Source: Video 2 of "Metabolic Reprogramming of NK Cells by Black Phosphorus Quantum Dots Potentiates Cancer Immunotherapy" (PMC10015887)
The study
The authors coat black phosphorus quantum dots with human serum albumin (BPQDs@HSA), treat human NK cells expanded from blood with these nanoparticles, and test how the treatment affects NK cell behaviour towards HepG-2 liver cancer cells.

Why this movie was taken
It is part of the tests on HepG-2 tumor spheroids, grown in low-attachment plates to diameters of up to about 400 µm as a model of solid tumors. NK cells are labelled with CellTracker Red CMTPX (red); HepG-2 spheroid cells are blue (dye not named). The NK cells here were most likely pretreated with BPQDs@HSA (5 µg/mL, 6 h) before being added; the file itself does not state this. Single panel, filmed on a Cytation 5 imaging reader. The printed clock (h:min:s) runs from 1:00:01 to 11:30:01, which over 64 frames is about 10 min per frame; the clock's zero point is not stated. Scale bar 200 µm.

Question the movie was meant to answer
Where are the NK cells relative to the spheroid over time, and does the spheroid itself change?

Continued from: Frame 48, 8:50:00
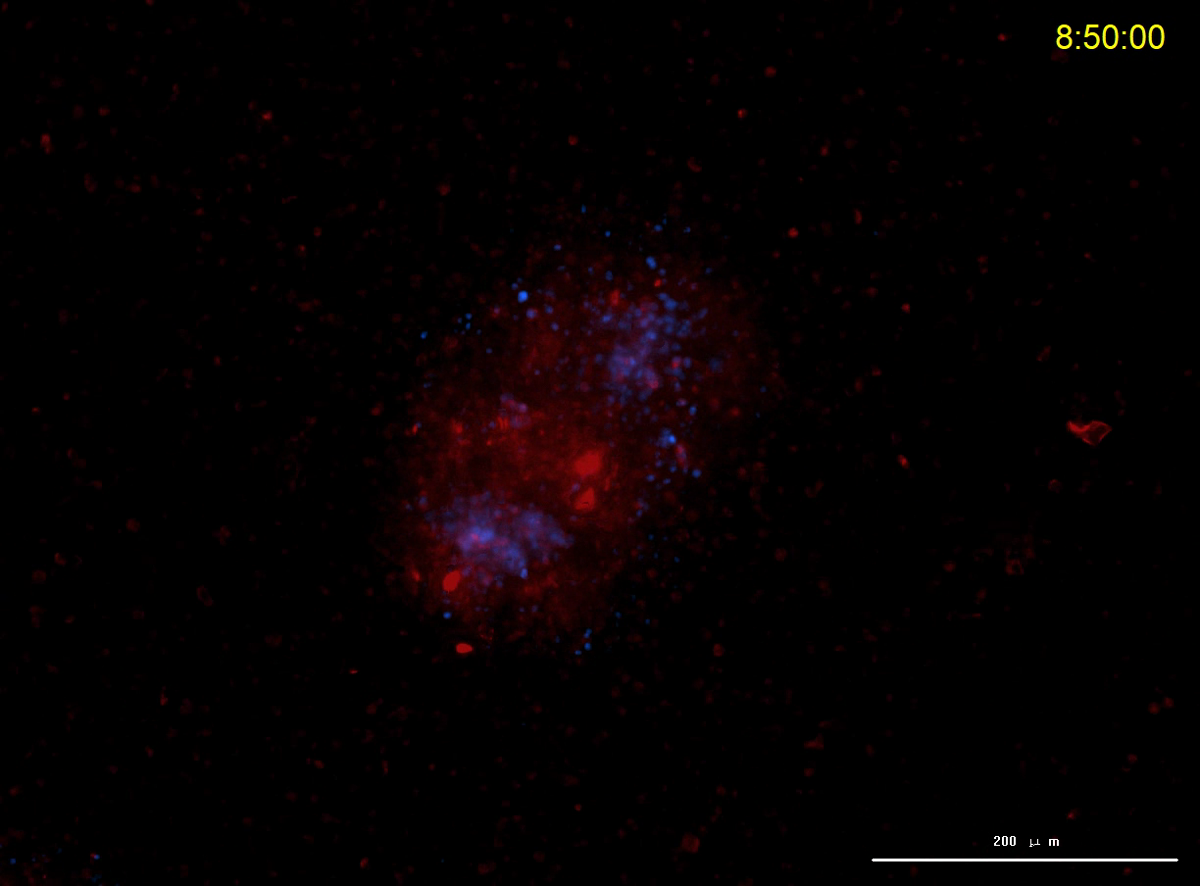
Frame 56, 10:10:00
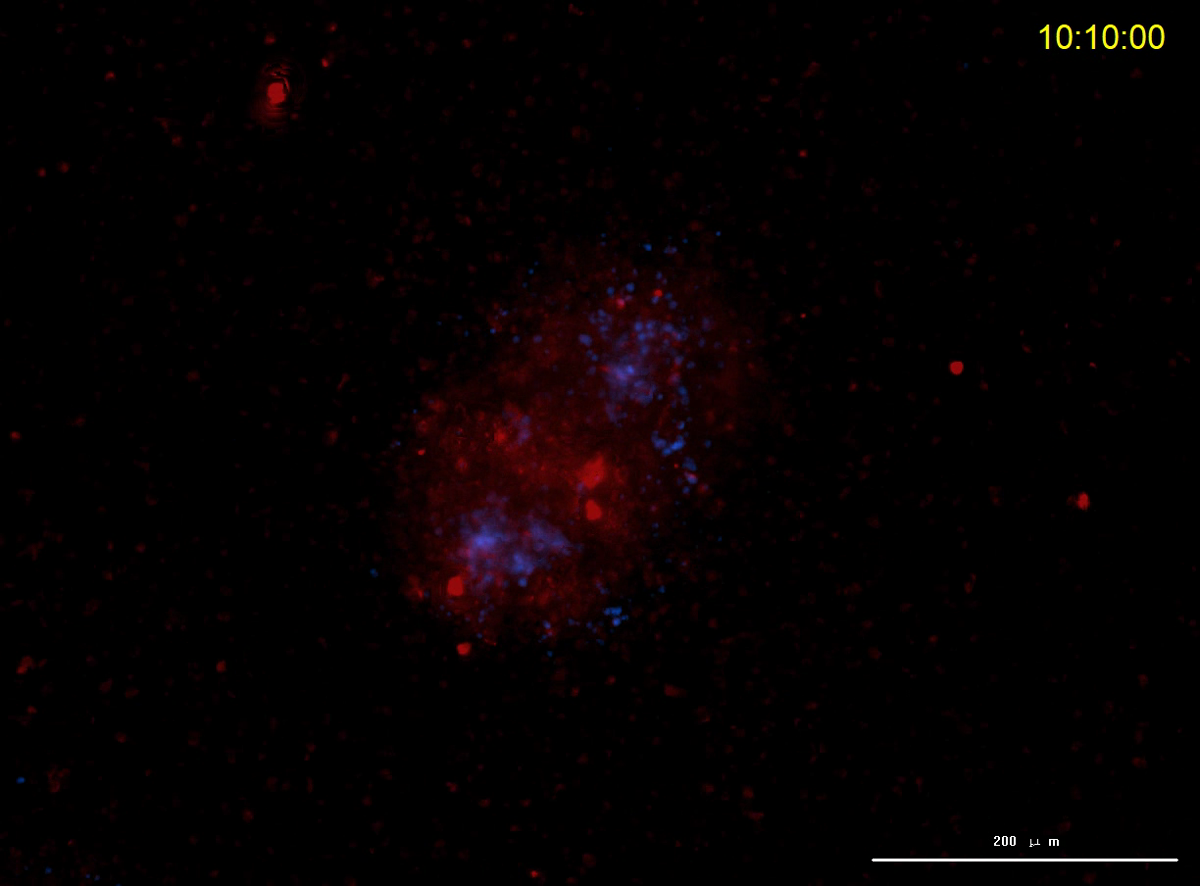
The tumour is still losing HepG-2 label, but more slowly. The outer remnant stays 75 to 80 µm across while its labelled area falls by about a fifth, and by about 10:00 the gap between its patches is clearly deeper. The smaller lobe's core shrinks further, losing about a third of its area, yet its centre stays as bright as before. Losing the margin while the centre holds suggests a surviving or dye-retaining nucleus. NK killing may be waning: in other work, NK cells that kill repeatedly run down perforin and granzyme B (PMC1828617). But the dye that remains may sit in cells already dead; the movie cannot separate these.

Labelled specks along the smaller lobe's opposite flank thin out, while those beside the neck regroup into a small cluster from about 9:20, and a clump gathers at the larger lobe's margin by 10:10. These are probably apoptotic fragments or loosened cells shifting and sticking together, not regrowth, which is unlikely this fast.

The paired NK clusters beside the neck, the one at the outer end and the one just beyond it stay lodged, and the broad CellTracker footprint holds. Free NK clumps pass through within a frame or so, with no sustained recruitment.

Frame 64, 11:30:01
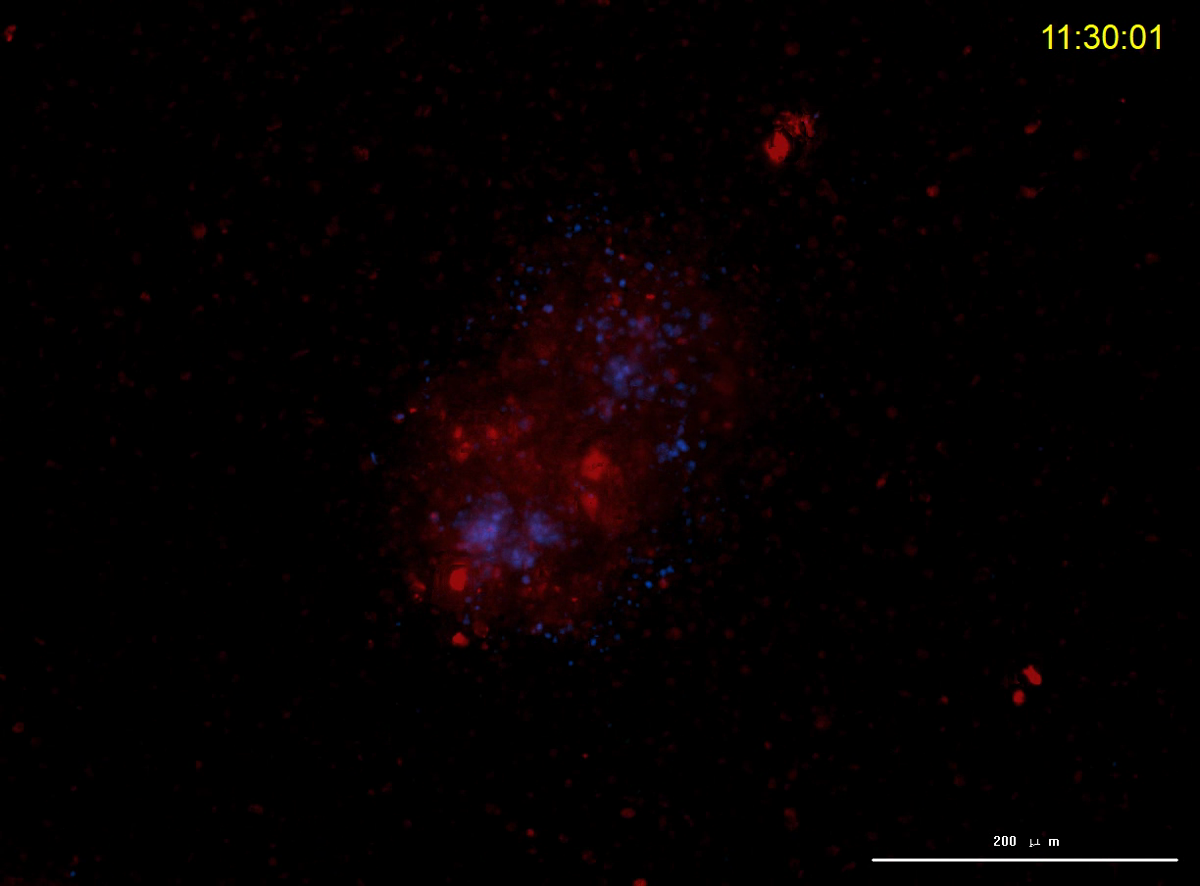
The HepG-2 remnants are still coming apart, and the smaller lobe now loses most. Its core shrinks to less than half its 10:10 area and becomes fainter and grainier. The outer remnant changes little: its patches stay clearly separated and it narrows only slightly. From about 10:40 to 11:10, tumour-labelled specks form a wider halo around the smaller lobe, some 20 to 30 µm farther out, which has partly thinned again by 11:30. They shift between frames, and the clump at the larger lobe's margin strings out by 10:20 to 10:30 and scatters by 10:40, as expected for loosely held apoptotic fragments or detached cells.

The NK clusters at the neck and outer end stay lodged, although the smaller of the neck pair dims at about 10:50, and free NK clumps remain transient.

Over 10.5 h, a cohesive tumour became separate remnants within a lasting NK-rich footprint. Perforin- and granzyme-mediated killing with loss of junctions is the likeliest cause, but without a death marker, depth or matched NK-free and untreated-NK controls, neither killing, infiltration nor a BPQDs@HSA effect is proven here.

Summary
NK cells adhere to tumour cells and, if activated, kill with perforin and granzymes; in other work they destroy spheroids much more slowly than monolayers (PMC4422268). At 1:00 the HepG-2 cells form one cohesive, two-lobed mass about 320 µm long, with NK cells scattered around and on it. By 1:20 to 2:20 NK signal concentrates over the larger lobe and neck, and after 2:40 to 3:00 it spreads more widely. HepG-2 label falls steadily, halving by 3:30. It empties first from the neck and draws back from the larger lobe's outer end, leaving two regions by 6:10 with NK signal between and around them. The smaller lobe wastes until about 8:10, slows, and loses most of its remaining core after 10:10. The larger lobe's outer remnant nearly stalls from 6:10 to 7:30, shrinks around 8:00, and splits into patches by about 10:00. By 11:30 about a tenth of the starting label remains, as faint remnants and specks within a lasting NK-labelled footprint. Progressive NK-mediated injury with loss of tumour-cell junctions is the likeliest explanation. Dye loss and bleaching probably contribute, because NK signal also fades on the tumour and around it; worsening focus is less likely, since the remaining specks stay crisp.

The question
Partly. NK cells begin around and over the spheroid (1:00:01), concentrate over the larger lobe and neck (2:20:01), and later occupy the zone between the tumour remnants and a shell around them (6:10:01 to 11:30:01), where compact clusters persist. The spheroid clearly changes: its continuous HepG-2 label becomes separate patches and specks. The paper's other movie looks different: over 12 h its spheroids keep their outline and about four fifths of their label, while NK cells gather mainly in a shell outside. So this label loss is not inevitable in such co-cultures. The condition and exposure of that movie are not stated, so it cannot serve as a matched control. The main movie shows sustained NK association and loss of the labelled tumour's continuity. It does not show whether NK cells lie inside, above or below the mass, because depth is unresolved, nor whether HepG-2 cells died, because there is no death marker. Spheroids can also contain many dead cells without NK cells (PMC4422268). Without matched spheroids alone and untreated NK cells, it cannot show any BPQDs@HSA effect.

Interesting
1. The NK-labelled footprint stays roughly 300 µm long while HepG-2 label disappears and draws back inside it. NK cells, matrix or unlabelled tumour cells may hold it together; released CellTracker may also contribute. Persistence is fairly certain, its composition is not. Test: confocal sections or clearing, with CD45, a HepG-2 marker, collagen and a viability dye.

2. Compact NK clusters hold their places for hours: one at the outer end from about 2:10, one just beyond it from about 3:10, one beside the neck from about 4:20 and its partner from about 5:40. Free clumps come and go. They may be NK cells held on tumour cells, or dead aggregates. Retention is well supported, function is not. Test: calcium imaging, CD107a and death dye, with LFA-1 blockade.

3. The larger lobe's outer remnant outlasts the tissue near the neck and most of the smaller lobe. It may be shielded, resistant, or already dead but dye-retaining. Early on, label in that lobe's dark middle rose slightly while its rim faded. Uneven loss is clear, although initial label was uneven too. Test: a nuclear-reporter HepG-2 line with caspase-3/7 and membrane-integrity dyes, plus HLA class I and NKG2D-ligand staining.

